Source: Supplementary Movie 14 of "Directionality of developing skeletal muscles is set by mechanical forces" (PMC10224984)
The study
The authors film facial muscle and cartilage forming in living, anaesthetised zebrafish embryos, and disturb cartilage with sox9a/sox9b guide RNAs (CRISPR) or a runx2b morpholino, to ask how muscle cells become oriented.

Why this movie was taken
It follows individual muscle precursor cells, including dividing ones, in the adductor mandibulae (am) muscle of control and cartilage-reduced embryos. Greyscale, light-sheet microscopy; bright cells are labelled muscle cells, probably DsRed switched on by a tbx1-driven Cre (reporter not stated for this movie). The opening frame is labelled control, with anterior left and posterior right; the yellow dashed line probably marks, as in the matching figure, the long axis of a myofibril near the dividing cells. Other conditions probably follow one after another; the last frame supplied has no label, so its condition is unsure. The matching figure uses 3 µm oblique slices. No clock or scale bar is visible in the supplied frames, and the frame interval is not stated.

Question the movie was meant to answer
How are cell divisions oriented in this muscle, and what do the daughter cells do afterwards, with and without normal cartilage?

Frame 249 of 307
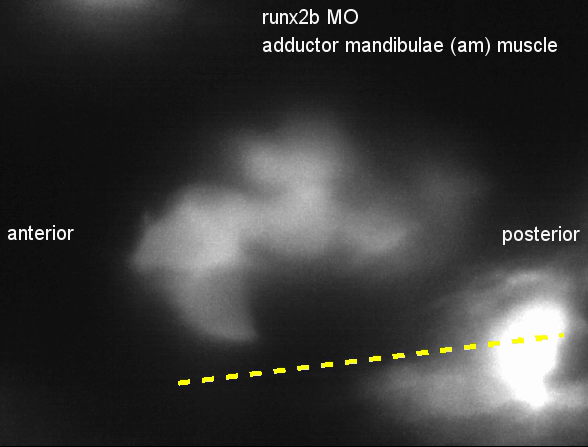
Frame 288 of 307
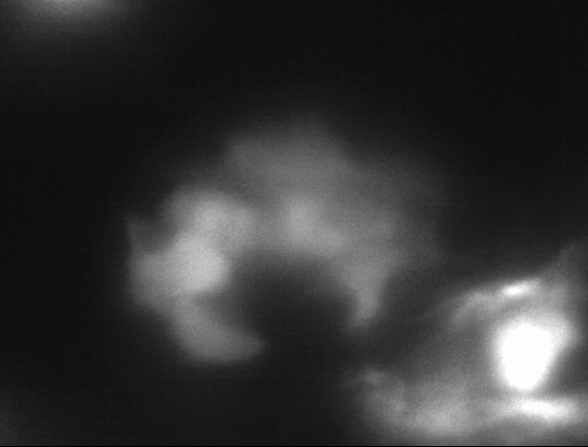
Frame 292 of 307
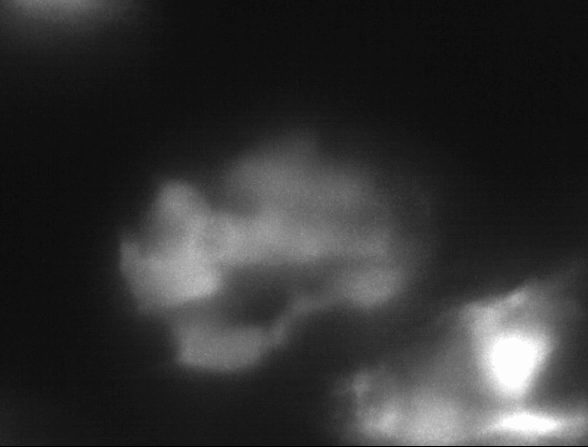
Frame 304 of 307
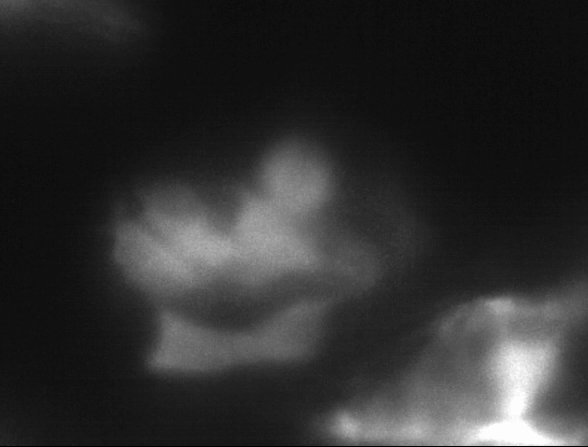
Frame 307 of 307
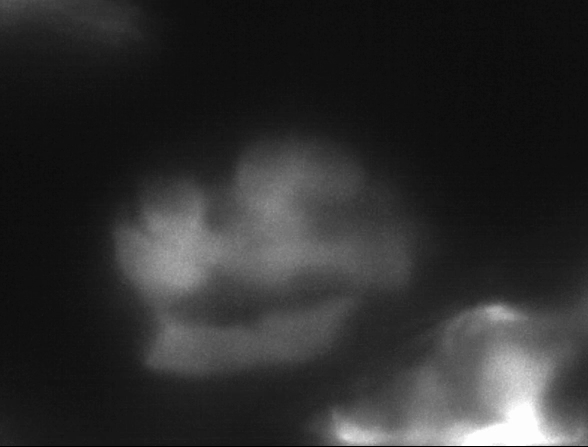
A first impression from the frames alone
The marked runx2b-morphant cell may have cleaved obliquely right after the second pointer. Seen: in the control and sox9a/b-guide embryos the authors hold the image on a rounded cell, and daughters follow almost at once. In the runx2b embryo the rounded outer lobe dims right after the equivalent hold, leaving a knob plus a new profile posterior and inward of it. Inference from that editing pattern: these may be the daughters. By eye, the line between them would run about 30-35 degrees off the marked axis, more oblique than in the other two embryos. The notes leave the axis open; if this pairing is right, the conclusion that division orientation is spared weakens. Blur and a stacked neighbour make the pairing uncertain.

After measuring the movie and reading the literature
One cartilage-poor muscle cell may have divided obliquely
In the one cartilage-poor (runx2b-knockdown) embryo shown, the two cells that the authors mark as freshly divided sit about 29-40 degrees off the muscle direction they drew, against about 2-12 degrees in the other two embryos, but this is one blurred division in one optical slice and does not show that cartilage loss tilts division.

Muscle precursors in the zebrafish jaw are said to divide along the muscle even when cartilage is reduced. The first reader thought that the runx2b-morphant example in Movie 14 might have divided obliquely. This is one cell, compared with one control and one sox9a/b division.

What cannot be shown comes first. There is no z stack or nuclear marker, so neither the division nor its spindle angle can be proved from the movie. My dimming test also weakened on checking. Frames 277-287 are a held image, so the sequence is 276, 288, 289, five minutes apart. At 288-289 the outer lobe fades, but the whole group also shifts 6-9 pixels. Corrected for that, the lobe loses 22-28%, while the touching neighbour loses 3-5%. This is the lobe's largest drop in 19 steps, yet an unmarked cell fades as much at two other steps. Light in the lobe-and-profile region falls and later returns, as a changed slice would also give. The posterior profile is not new either; a maximum lies near it from frame 275.

The strongest evidence for a division is therefore the authors' own. Fig. 4k places its arrowheads on exactly this knob and this profile. The pairing inferred from the editing is the published one. I put it at about 70%.

Given that pair, the projected angle is larger than in the other two embryos. It lies 29 degrees off the drawn axis when first separate and 36-40 over the next four frames, against 9-12 in control and 2-4 in sox9 (medians). The reader's 30-35 was fair. The paper gives no angle; it says division follows the muscle axis 'similar to control', from four samples per condition.

Whether the spindle was oblique is untested. Just before separation the lobe's two maxima lie about 12 degrees off axis, and one frame earlier 22. Daughters may have moved after cleavage, as pairs do in mouse epidermis (PMC6959978), or those maxima may be parts of one cell. No fibre is visible under the drawn line, although a lower elongated cell at 7-8.5 degrees agrees with it.

Off-axis division is ordinary in muscle precursors: about a third of first satellite-cell divisions on isolated fibres are vertical (PMC3157006). Movie 9 gave no clean runx2b pair, so repetition cannot be tested.

The printed example illustrates spared orientation less well than the text suggests. It does not show that cartilage loss misorients division.

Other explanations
1. Near-axial cleavage, then daughter displacement (about 35%, a version of the leading reading). For: 12 (288) -> 29 (289) -> 40 (290) degrees. Against: the 288 maxima may be parts of one cell, and 276 reads 22.
2. No division in view: the lobe retracted or left the hand-picked slice, exposing an older neighbour (about 25%). For: profile maximum present from 275; the group shifts 6-9 px at that step; non-dividing cells dim as much at other steps; light is lost from the box then returns. Against: neighbour steady at 3-5% after drift correction; the authors mark this pair.
3. Axis uncertainty: the division is acceptably axial on a better axis (about 30%, overlaps the others). For: no fibre is visible under the dashed line; the cell band lies at -4 to -17 degrees, giving roughly 16-26 degrees in frames 290-293; by eye the figure's sox9 axis (about -21) differs from the movie's (-13). Against: the lower elongated strip at +7 to +8.5 degrees agrees with the drawn axis, and the band probably contains a daughter, so using it is circular.
4. A truly oblique spindle caused by cartilage loss (about 15% including the cause): possible, but n = 1 cannot establish it.

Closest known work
Nearest: PMC10224984 (opened; the source). Same division and same pair; it concludes orientation is spared. What is left as new is only the measured projected angle of its one printed runx2b example.
PMC3157006 (opened by keyword): satellite cells on isolated fibres; about 65% of first divisions parallel to the fibre, 35% vertical, so off-axis division occurs in muscle precursors without cartilage perturbation. Differs: adult cells in vitro, binary scoring.
PMC6959978 (opened by keyword): mouse epidermis; daughter-pair angle changes within about 30 min of anaphase onset, so a post-cleavage angle need not equal the spindle angle. Differs: epithelium, correction towards preferred axes.
PMC4169662, PMC6302072, PMC11165716 (abstracts only): force or tension orients division. PMC2543113 (abstract only): zebrafish fast-muscle morphogenesis. None seen to measure division angle in cartilage-less head muscle.

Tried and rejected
Fixed-circle dimming of 33% as evidence: superseded by drift-corrected 22-28%. Dimming as a specific sign of division: rejected, the lower cell falls as much at 2 other steps; uncorrected local drops as large also occur at 270->271 and 292->293. Correlation of 0.875 at 288->289 is likewise partly drift. Light conservation between lobe and daughters: came out against. Valley depth as a division test: fails on the visible control. Profile as newly appearing: rejected. Tissue band as axis: circular. More runx2b divisions in Movie 9: none clean. A check returned nothing; the drift test was rerun in checks, with a known shift recovered correctly in a check.

